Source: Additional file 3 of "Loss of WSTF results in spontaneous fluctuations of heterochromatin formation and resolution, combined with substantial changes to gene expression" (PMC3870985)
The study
The authors disrupt BAZ1B, the gene encoding WSTF, in hTERT-RPE1 cells (a telomerase-immortalised, diploid human female retinal pigment epithelial line). They ask how losing WSTF affects chromatin, including that of the inactive X chromosome, and gene expression.

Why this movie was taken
Fixed and stained cells give only snapshots, so the authors followed a heterochromatin protein in living knockout cells. The cells are BAZ1B -/- clone D5 (both alleles targeted), transiently transfected by Nucleofection with HP1β-GFP (green). HP1 proteins bind heterochromatin and are known to associate with the inactive X. Only cells expressing the construct are expected to glow. Single panel, spinning disk confocal, 60X, one image every 10 min for 62 h 20 min; no printed clock or scale bar. The authors note that frequent illumination may slow the cell cycle.

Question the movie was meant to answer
How is HP1β-GFP distributed in the nuclei of living cells without WSTF, does that distribution change over time, and what becomes of the cells?

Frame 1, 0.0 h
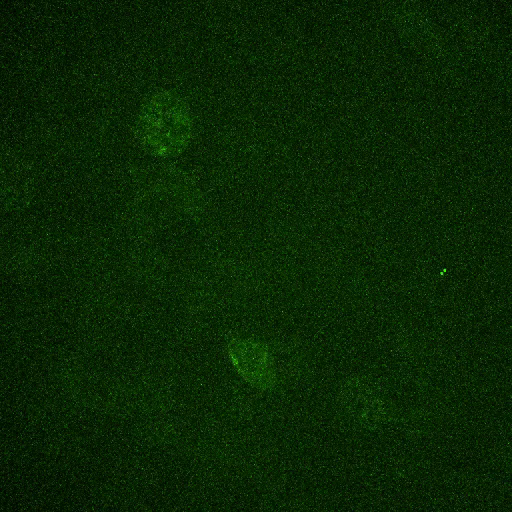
These cells are using HP1β-GFP to mark where their chromatin is compacted. HP1β's chromodomain binds histone H3 methylated on lysine 9, and its chromoshadow domain dimerises and recruits partners. From other work, each HP1 molecule stays bound for only seconds, so a lasting focus reflects a stable density of binding sites rather than fixed protein. WSTF partners the ISWI remodeller SNF2H, which slides nucleosomes, and it has been linked to keeping replicated chromatin open. Without it, heterochromatin might spread or condense abnormally, and the inactive X, a large silent domain often lying at the nuclear edge, is a natural place to look. The movie tests whether that organisation is stable or changes as the knockout cells live, divide or die.

At the start, two cells clearly express the reporter and at least one more does so faintly, as expected from uneven plasmid uptake and perhaps early expression. Their smooth oval nuclei suggest interphase. HP1β is spread in a fine granular pattern with small denser patches, including some at the nuclear margin in both brighter cells. One could be the inactive X, but no X marker confirms it. The intense paired dots lie outside any visible nucleus, so I would not read them as heterochromatin.

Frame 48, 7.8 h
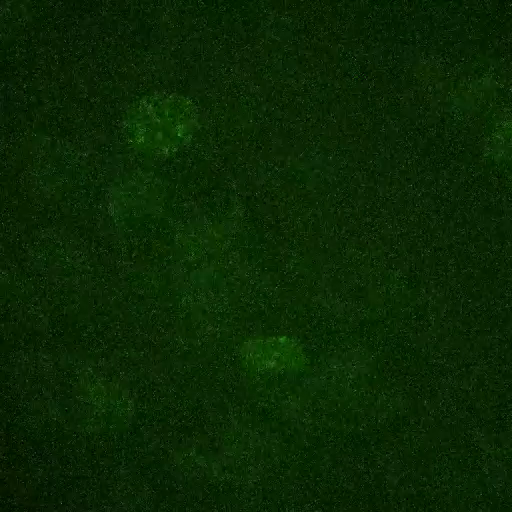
Both brighter cells stay in interphase, and HP1β remains organised as fine granules with denser patches, so for these hours the heterochromatin pattern persists without WSTF. Neither cell shows chromosome condensation or division.

The lower cell's nucleus is turned and reshaped, and its heterochromatin travels with it. It goes from an oblique oval to a more compact form by 4 h, then to a wide, flattened oval by 6.5 h. Its dense HP1β focus stays on one edge until about 5 h, then moves round the margin to the adjacent edge by about 6 h, remaining visible throughout and compact by the end. That continuity favours real rotation of the nucleus over a new focus coming into the optical section. Probably actin and microtubules turned it through the LINC complex, carrying lamina-attached chromatin along.

The upper nucleus broadens, its outlined area growing by roughly 30%, perhaps through cell spreading, a tilt or growth before division. Another expressing cell enters from the edge of view at about 0.7–1 h, pauses, and moves back toward that edge from about 3.7 h, consistent with RPE1 motility. The paired dots vanish by 1.3 h, supporting their exclusion as heterochromatin.

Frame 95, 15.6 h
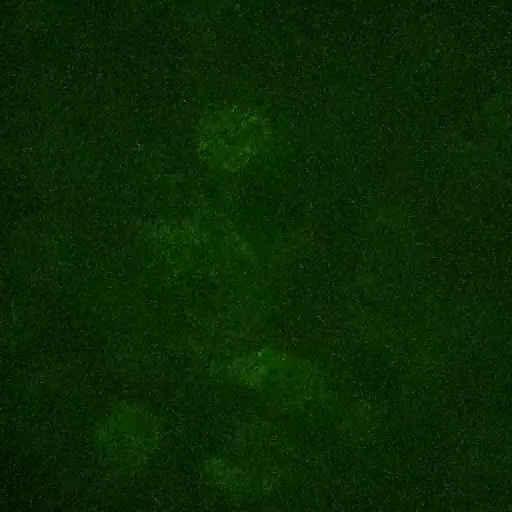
The two brighter knockout cells remain in interphase, keeping their HP1β-rich domains while their nuclei are moved and deformed. The upper nucleus stays round and carries many small foci through 14.3 h, drifting away from its neighbours until about 10.5 h, then reversing and travelling more than a nuclear diameter by 15.6 h. Its foci are softer at the end, their contrast falling by about a quarter, although the nucleus as a whole has not lost signal. Bleaching or loss of transient expression therefore does not explain the softening, which leaves focus drift or a real redistribution of HP1β.

The lower nucleus narrows to a wedge by 10.5–11.6 h, with one dense HP1β focus still on the same edge. Probably cytoskeletal tension or crowding squeezes it. By 15.6 h a dense patch remains at one end, beside a dimmer extension that may be an overlapping neighbour or a tilted nucleus. Neither nucleus shows condensed chromosomes or a mitotic collapse at any time in this interval.

A faint cell at lower left now shows a clearer round nucleus, perhaps from rising expression or better focus, while the expressing cell at the edge of view fades from sight.

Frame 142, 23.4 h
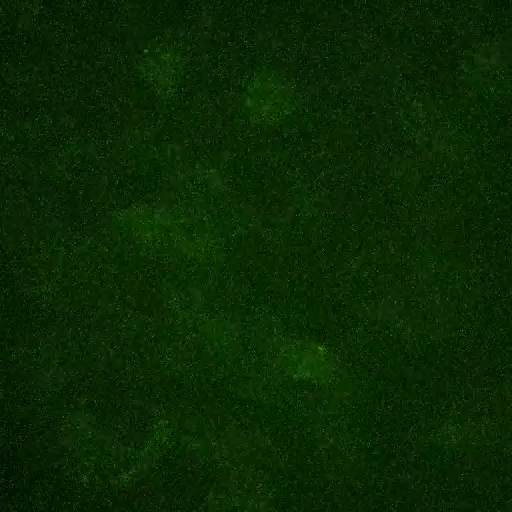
The upper knockout cell divides in view, so losing WSTF does not stop it from completing mitosis. Its foci blur from about 17 h and the nucleus is nearly smooth by 18.0–18.3 h. From 18.6 to 19.6 h HP1β spreads as a dim haze over an area wider than the former nucleus, so the reporter has left chromatin and the envelope has probably broken down. At 19.8 h it reappears sharply on two narrow parallel plates of condensed chromosomes, which separate further and round up into two small nuclei by about 20.5 h. In other cells, Aurora B phosphorylates H3 serine 10 beside methylated lysine 9 and releases HP1 from chromatin [PMC5852645]; the return on the separated plates fits reversal of that switch around anaphase. The earlier broadening was therefore probably growth before division.

Both daughters start with similar HP1β signal, and granules are visible in both by about 21 h, so binding sites were probably inherited. The lower nucleus turns and shifts but keeps a dense focus at its edge. The round lower-left nucleus is lost after about 19–20 h, and by 21.8 h a curved haze borders a dark oval there. This is probably cytoplasm around a non-expressing nucleus, so it does not show division or damage.

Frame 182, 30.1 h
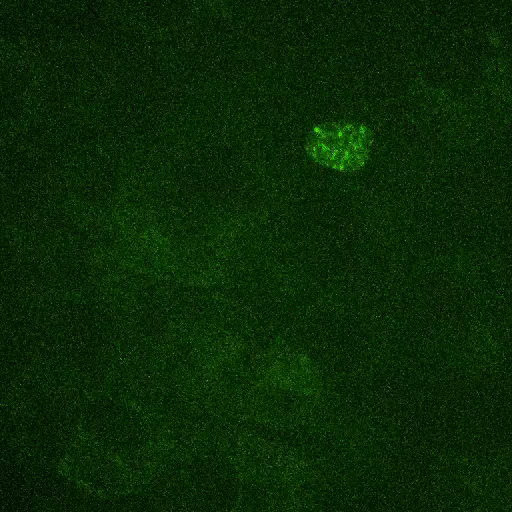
One daughter of the upper cell accumulates HP1β in many bright clusters, showing that a nucleus without WSTF can build a strongly punctate heterochromatin pattern after division. Its nucleus is faint and only weakly granular at 23.4 h, gains granules by 25.6–26.8 h, then coarsens into foci and short strands by 30.1 h. One dense focus stands at its margin from about 24.5 h and persists. The nucleus migrates, indents at 27.9 h and ends somewhat larger, which argues against prophase or apoptotic shrinkage.

Total nuclear HP1β-GFP rises more than fourfold, whereas the contrast of the clusters relative to the rest of the nucleus rises only about 1.5-fold. Most of the brightening therefore probably comes from newly made reporter, on top of a real gain in clustering as G1 proceeds. Abnormal compaction from WSTF loss remains possible.

The sister began with a similar signal and carries a bright spot at 24–25 h, but its signal falls to less than half while it migrates away, and it leaves the field at about 30 h. Unequal reporter synthesis could explain the contrast, though the sister may also have dropped out of focus. The lower nucleus dims but keeps its edge focus.

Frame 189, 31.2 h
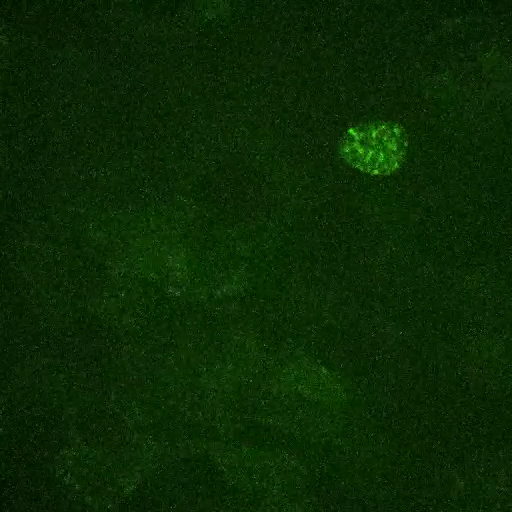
The punctate daughter now holds its heterochromatin pattern steady while its nucleus is carried about half a nuclear width farther from the lower cell. The dense focus keeps its place at the trailing margin throughout, so the nucleus is translating with little rotation. Because HP1β at heterochromatin exchanges with a half-time of about ten seconds in other cells [PMC2701926], this stability suggests that the underlying binding sites persist, perhaps in chromatin tethered to the lamina. Whether that focus is the inactive X remains unknown.

The nucleus rounds from a squarish outline, probably as cytoskeletal load on it shifts during migration. Its clusters stay numerous and their contrast is unchanged, so the coarsening seen earlier has levelled off, although the total signal still rises by about a tenth, probably as more reporter is made. Nothing here suggests entry into mitosis or death.

The lower nucleus stays dim and drifts the same way, with its small focus still at the edge.

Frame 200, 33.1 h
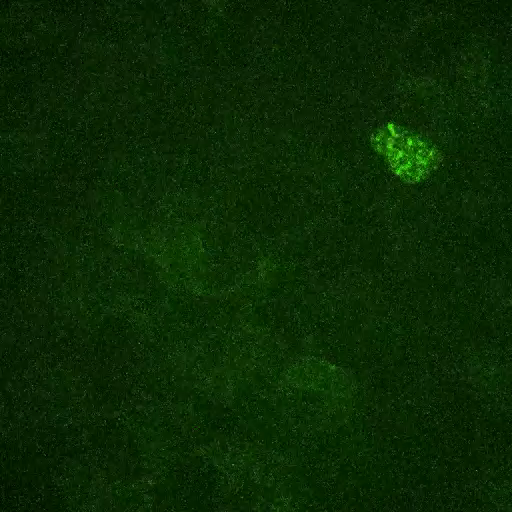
The punctate daughter is now being deformed as it moves, and its heterochromatin goes with it. Its nucleus keeps a rounded outline until about 32.2 h, then narrows into an oblique pear shape. By 33.1 h a small lobe is pinched off from the main body by a shallow waist. Uneven actomyosin or microtubule forces probably cause this, perhaps where the lamina is locally soft. The volume cannot be judged from one optical section.

The dense HP1β focus stays at the margin, but by 32.7–33.1 h it becomes a short bar reaching inward beside the new lobe. HP1β-bound chromatin may be following an infold of the envelope or being stretched with it, although a tilt could also bring more of an existing domain into the section. The other clusters look somewhat coarser, which crowding in a narrower nucleus could explain. Separate foci and a continuous outline give no clear sign of mitosis or apoptotic fragmentation.

The lower nucleus remains faint, with a small edge spot intermittently visible.

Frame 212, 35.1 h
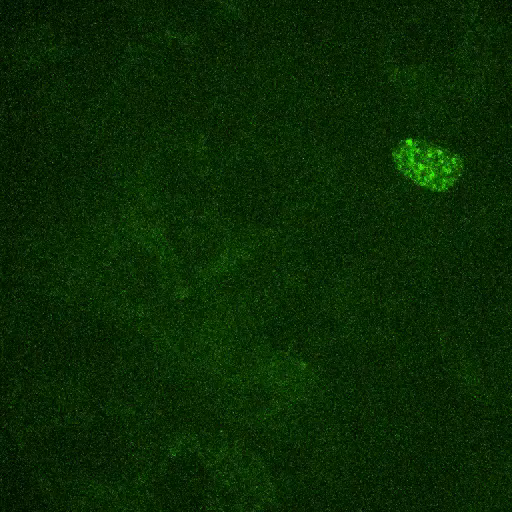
The punctate daughter's nucleus recovers from its deformation, so the pinching was a reversible mechanical strain and not the start of fragmentation. A notch still indents one flank at 33.4 h, but the outline is a nearly smooth oval by 33.7 h and stays so. Probably the local cytoskeletal load eased and the elastic lamina, together with compacted chromatin that helps stiffen nuclei in other cells, pulled the envelope back into shape.

The marginal HP1β bar shortens as the notch disappears and is a compact focus again by about 34.7–35.1 h, still at the same edge. This fits a domain stretched or folded with the envelope, although a tilt back could look similar. The other clusters stay numerous and separate through a small further drift, so heterochromatin organisation survives the strain without WSTF, with no sign of mitosis or death.

The lower nucleus is faint but still carries its edge focus. Near the bottom, a faint haze around a darker oval is probably the autofluorescent cytoplasm of a non-expressing cell.

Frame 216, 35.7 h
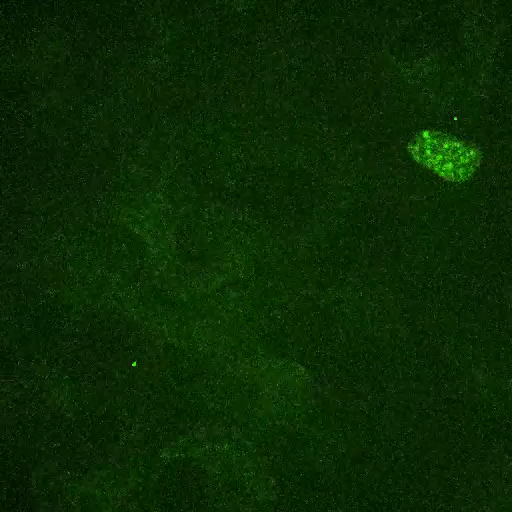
The punctate daughter stays in interphase and keeps its heterochromatin pattern while its nucleus moves on by about a quarter of its length, away from the lower cell, mostly after 35.4 h. Its long axis hardly turns, and the dense HP1β focus stays on the same margin as a compact spot. The nucleus is therefore probably being carried along by the cell's migration rather than rolling. The focus has not stretched back into a bar, which supports reading the bar as a passing effect of strain or tilt.

The interior clusters remain numerous, and their slight softening is no larger than frame-to-frame variation, so it gives no evidence of heterochromatin loosening. One flank flattens slightly around 35.2–35.4 h without a new lobe forming.

The small focus at the lower nucleus's edge persists. Two sharp dots that appear outside any visible nucleus at 35.7 h are unlikely to be chromatin.

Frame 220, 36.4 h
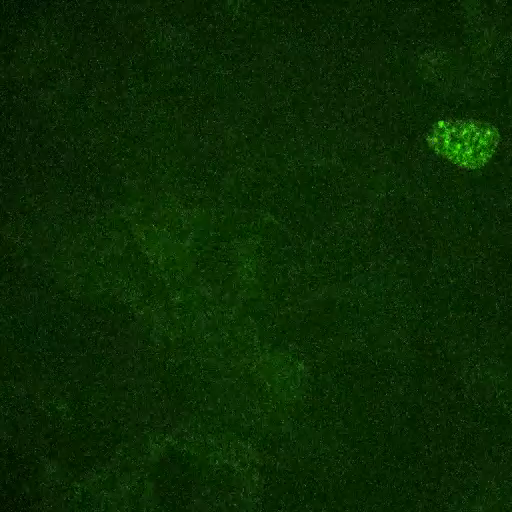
The punctate daughter remains in interphase and keeps its heterochromatin organised while its nucleus is carried about another quarter to a third of its length away from the lower cell. The movement is gradual, and the dense HP1β focus travels with the nucleus at the same margin, still compact. This adds to the evidence for translation with little rolling.

The nucleus changes from an oblique oval to a blunt wedge, broader at its leading end and flattened along the margin carrying the focus. Probably uneven cytoskeletal load during migration is reshaping it again, though a slight tilt could contribute. Unlike at 33 h, no lobe pinches off and the focus does not stretch into a bar, so this strain seems milder. The interior clusters stay numerous, without a consistent change in sharpness.

The two dots are gone by 35.9 h, supporting their exclusion as chromatin. The lower nucleus remains barely distinguishable, with a faint edge spot discernible around 36.1 h.

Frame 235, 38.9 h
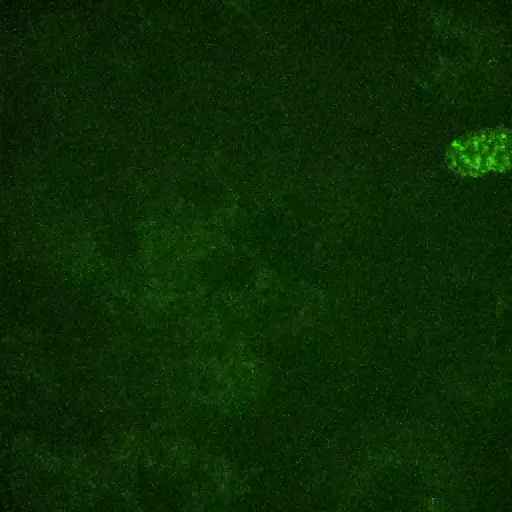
The punctate daughter pauses and then resumes migrating, with its nucleus straining again as it goes. Until about 37.6 h the nucleus makes little forward progress and shifts mainly sideways, while its outline changes between a wedge and a rounded triangle. It then advances until its leading end leaves the field. By 38.6 h it looks lower and longer, with an indentation in the flank opposite the dense HP1β focus, shallower by 38.9 h. Probably renewed cytoskeletal pulling or a neighbouring obstacle bends it, but its full shape is now hidden.

The focus stays at the trailing margin and lengthens into a short inward bar by 38.9 h. This resembles the 33 h episode, so deformation or tilt probably stretches this domain repeatedly, although here an envelope infold beside it is not evident. The other clusters look somewhat coarser and more strand-like, possibly for the same reason. Nothing suggests mitosis or death.

The faint lower nucleus drifts the opposite way, still barely distinguishable.

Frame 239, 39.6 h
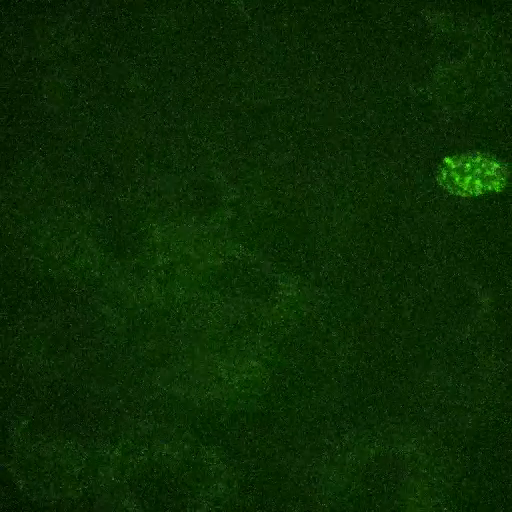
The punctate daughter stops advancing and its nucleus is drawn back into view, so migration in this knockout cell is not steadily directional. The nucleus first slides sideways by roughly half its width, then from about 39.2 h slips back slightly. Its leading end re-enters the field by 39.6 h as a closed, blunt oval, and its long axis has turned a little. Probably the cell changed polarity or lost grip at its front, shifting the balance of actomyosin and microtubule forces on the nucleus. RPE1 cells often turn this way, and the cell edge is not visible to decide.

The dense HP1β focus keeps its corner of the margin. The inward bar has shortened by 39.1 h, though a small tail reappears, so its shape varies with strain or tilt without the domain dispersing. The interior clusters look more separate by 39.6 h, while the intact outline argues against mitosis or fragmentation. The lower nucleus is faint but can still be told apart from the surrounding haze.

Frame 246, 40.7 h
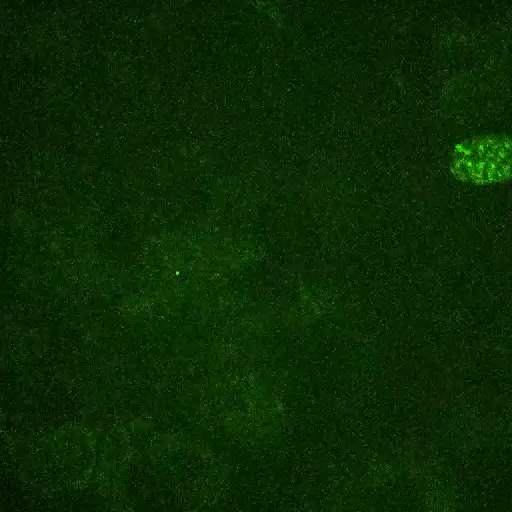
The punctate daughter resumes its advance in two steps, which fits a cell repeatedly re-aiming its migration. Its nucleus moves forward by about a fifth of its length until 39.9 h, carrying its leading end out of view again. Forward motion then stalls, and after about 40.2 h the nucleus slides sideways by roughly a third of its width. The slip back seen before was therefore brief, probably a temporary shift in cytoskeletal pulling.

A shallow dent in one flank near the leading end at 39.7–39.9 h is no longer evident by 40.6 h, and the visible envelope becomes a smooth, rounded oval. The dense HP1β focus keeps its corner, but by 40.7 h it extends inward as a short bar or two touching foci. Because the visible outline is now smooth, obvious bending cannot explain this bar, making a tilt or local chromatin motion more likely. The other clusters remain numerous and separate, with no sign of mitosis or death.

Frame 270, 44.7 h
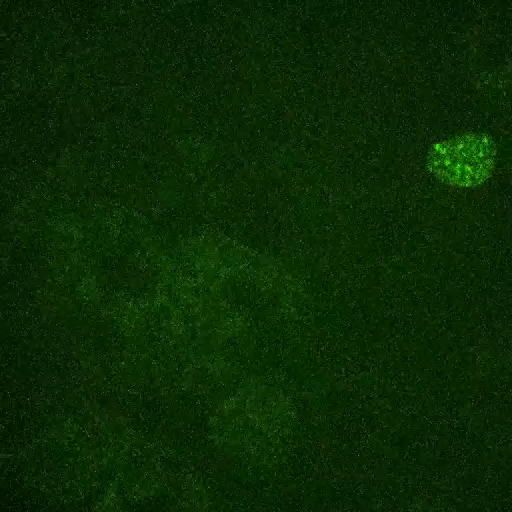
The punctate daughter stops advancing and its nucleus relaxes into a shorter, rounder form, as though the pull on its leading end has eased. The leading end comes back inside the field by about 42.1 h while the trailing end retreats only slightly, so the nucleus probably shortened as well as moved. It then stays nearly in place, with a brief tilt of its outline around 42.7 h, before slipping back about a fifth of its length by 44.7 h. Probably the cell's polarity has weakened or is reversing.

The dense HP1β focus keeps the same corner, and its bar is compact by about 44.0 h, with a small neighbouring focus at 44.7 h. This supports a persistent domain whose apparent shape varies with tilt or strain. The interior clusters look somewhat dimmer, but the nuclear outline has widened by about a tenth while the total signal is steady and the clusters' relative contrast barely changes. The same HP1β is therefore probably spread over a wider, flatter nucleus, and there is little evidence of heterochromatin loosening or bleaching. The intact outline shows no mitosis or death.

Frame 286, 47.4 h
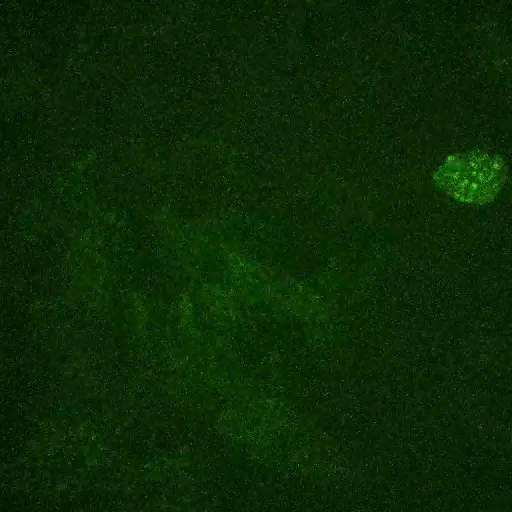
The punctate daughter's migration reverses again, so its polarity is still unsettled. The nucleus slips back by about a quarter of its length until about 46 h, then advances past its earlier position by 47.4 h while also shifting sideways. As the direction changes, its trailing end tapers from a rounded corner into a blunt point, clearest from 46.5 h. Probably cytoskeletal tension holds back the rear as the front pulls again, although nuclear tilt could contribute.

The HP1β pattern softens modestly in this interval: strong separate clusters at 45.2 h give way to smaller foci on a more even nucleoplasm, with contrast down by about 15% and total signal by about 9%. The dense marginal focus weakens and stretches around 45.7–46.7 h as the rear tapers, but by 46.9–47.4 h it is again the strongest focus in the nucleus. Its binding sites therefore persist through the strain. A real redistribution of HP1β is possible for the interior clusters, perhaps with cell-cycle progression, while focus drift could also blur them. The nucleus stays intact and of similar size, without evident mitosis or apoptotic shrinkage.

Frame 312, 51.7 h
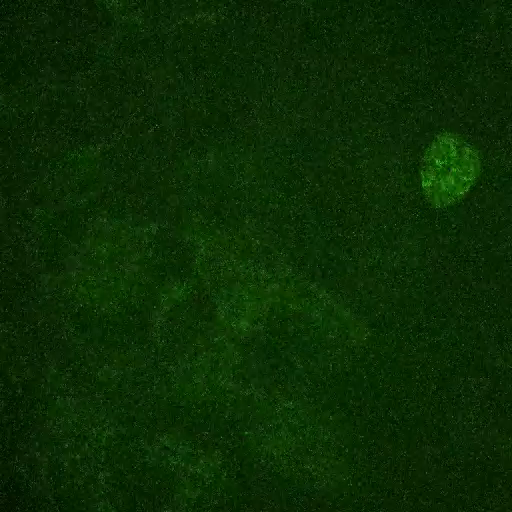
The punctate daughter stops advancing and its nucleus rotates while its HP1β pattern becomes fainter. The nucleus slides sideways by about half its width by 48.0 h, losing the tapered trailing end, then largely reverses that move by 49.5 h and ends roughly a quarter of its length farther back. From about 48.2 h its long axis turns, by nearly 80° in all, and the dense marginal focus travels round the edge by a similar angle in the same direction. The focus is followed almost continuously, so this is true in-plane rotation of the nucleus with its peripheral chromatin attached. Probably the pull from the cell front has eased and the cytoskeleton is re-aiming.

The clusters at 47.4–48.0 h become small, weak foci and short strands on a more even nucleoplasm from 50.2 h. Much of this dimming is spreading, because the nuclear outline enlarges by about 14% as total signal falls by about 11%. The relative contrast of the clusters drops only slightly, far less than in the mother before it divided, so approach to mitosis is not well supported. Bleaching, plasmid loss or focus drift could explain the lost signal. The envelope stays intact, with no condensed chromosomes, division or apoptotic shrinkage.

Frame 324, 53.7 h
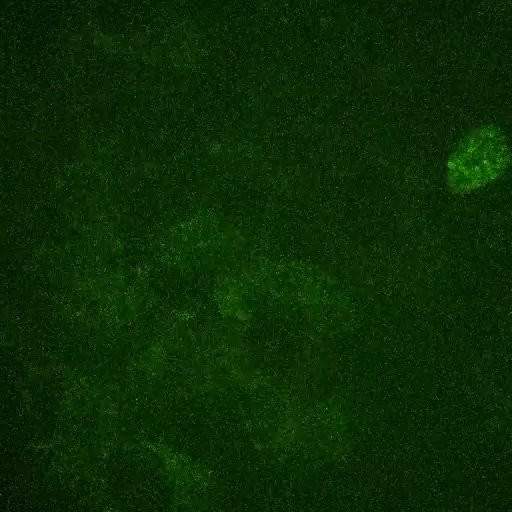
The punctate daughter migrates again with its heterochromatin pattern intact, which weakens my earlier suggestion that softening was a prelude to mitosis. The nucleus advances by roughly 40% of its length, without the reversals seen before, and nears the edge of view. A compact focus stands out at its trailing margin, and by 53.0–53.7 h separate interior clusters are slightly clearer on the nucleoplasm. Cluster contrast recovers by only about a tenth while total signal keeps falling, so the binding sites probably persisted. Small changes in focus or nuclear tilt could account for the difference, though real reassembly of HP1β clusters cannot be excluded.

The nucleus also narrows, and its long axis swings back toward the direction of travel by roughly 25–30°. The marginal focus moves round the margin by a similar angle in the same direction, which reverses part of the previous rotation and again fits a nucleus turning as a unit. The intact outline gives no sign of division or death. Around it, faint haze shifts around darker ovals, probably the cytoplasm and nuclei of moving non-expressing cells.

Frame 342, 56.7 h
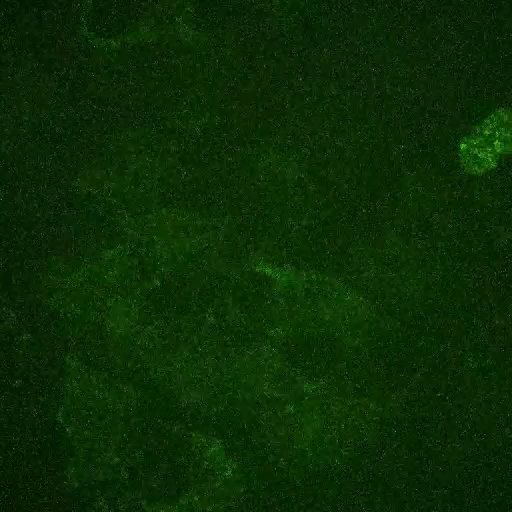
The punctate daughter hesitates at the edge of view, then advances again with its nucleus narrower and bent. The nucleus slips back slightly by 54.7 h, flattens into a blunt-ended, elongated form by 55.2 h, and then its long axis swings back toward the direction of travel. By 56.2 h the leading end has left the field, and by 56.7 h the flank opposite the HP1β-rich focus is indented. Probably shifting cytoskeletal pull or a neighbour compresses it, as in the 38 h episode, but part of the nucleus is now hidden.

The dense focus keeps to the trailing margin and turns with the long axis, first one way and then back. It varies slightly in strength around 55 h but stays the strongest focus throughout, so its binding sites persist through the bending. The interior clusters look somewhat coarser by 56.7 h, one lying near the indentation, perhaps because the strained nucleus is crowded. The visible envelope stays intact, without condensed chromosomes or fragmentation. Faint non-expressing cells continue to rearrange nearby.

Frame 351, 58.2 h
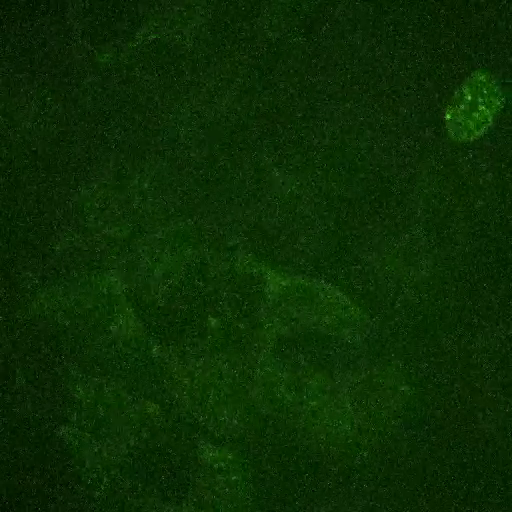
The punctate daughter stops advancing and its nucleus recovers from the bend, so this was another reversible strain. The nucleus moves sideways by nearly half its length and slips back slightly, bringing the hidden leading end into view. The flank indentation shallows and is gone by about 57.8 h, and by 58.2 h the whole nucleus is a smooth, closed oval. Probably the compressing load eased and the lamina sprang back as the cell re-aimed.

The dense HP1β focus keeps to the trailing margin and is a compact, bright spot from 57.5 h. The interior clusters separate into smaller foci, some around a darker area that may be a nucleolus, so the coarser look at 56.7 h probably came from crowding or tilt.

About 38 h after it was born, this cell has not visibly divided or died. RPE1 cells usually cycle in about a day [PMC5077699], so its cycle is probably slowed or paused, but illumination could explain that as well as WSTF loss.

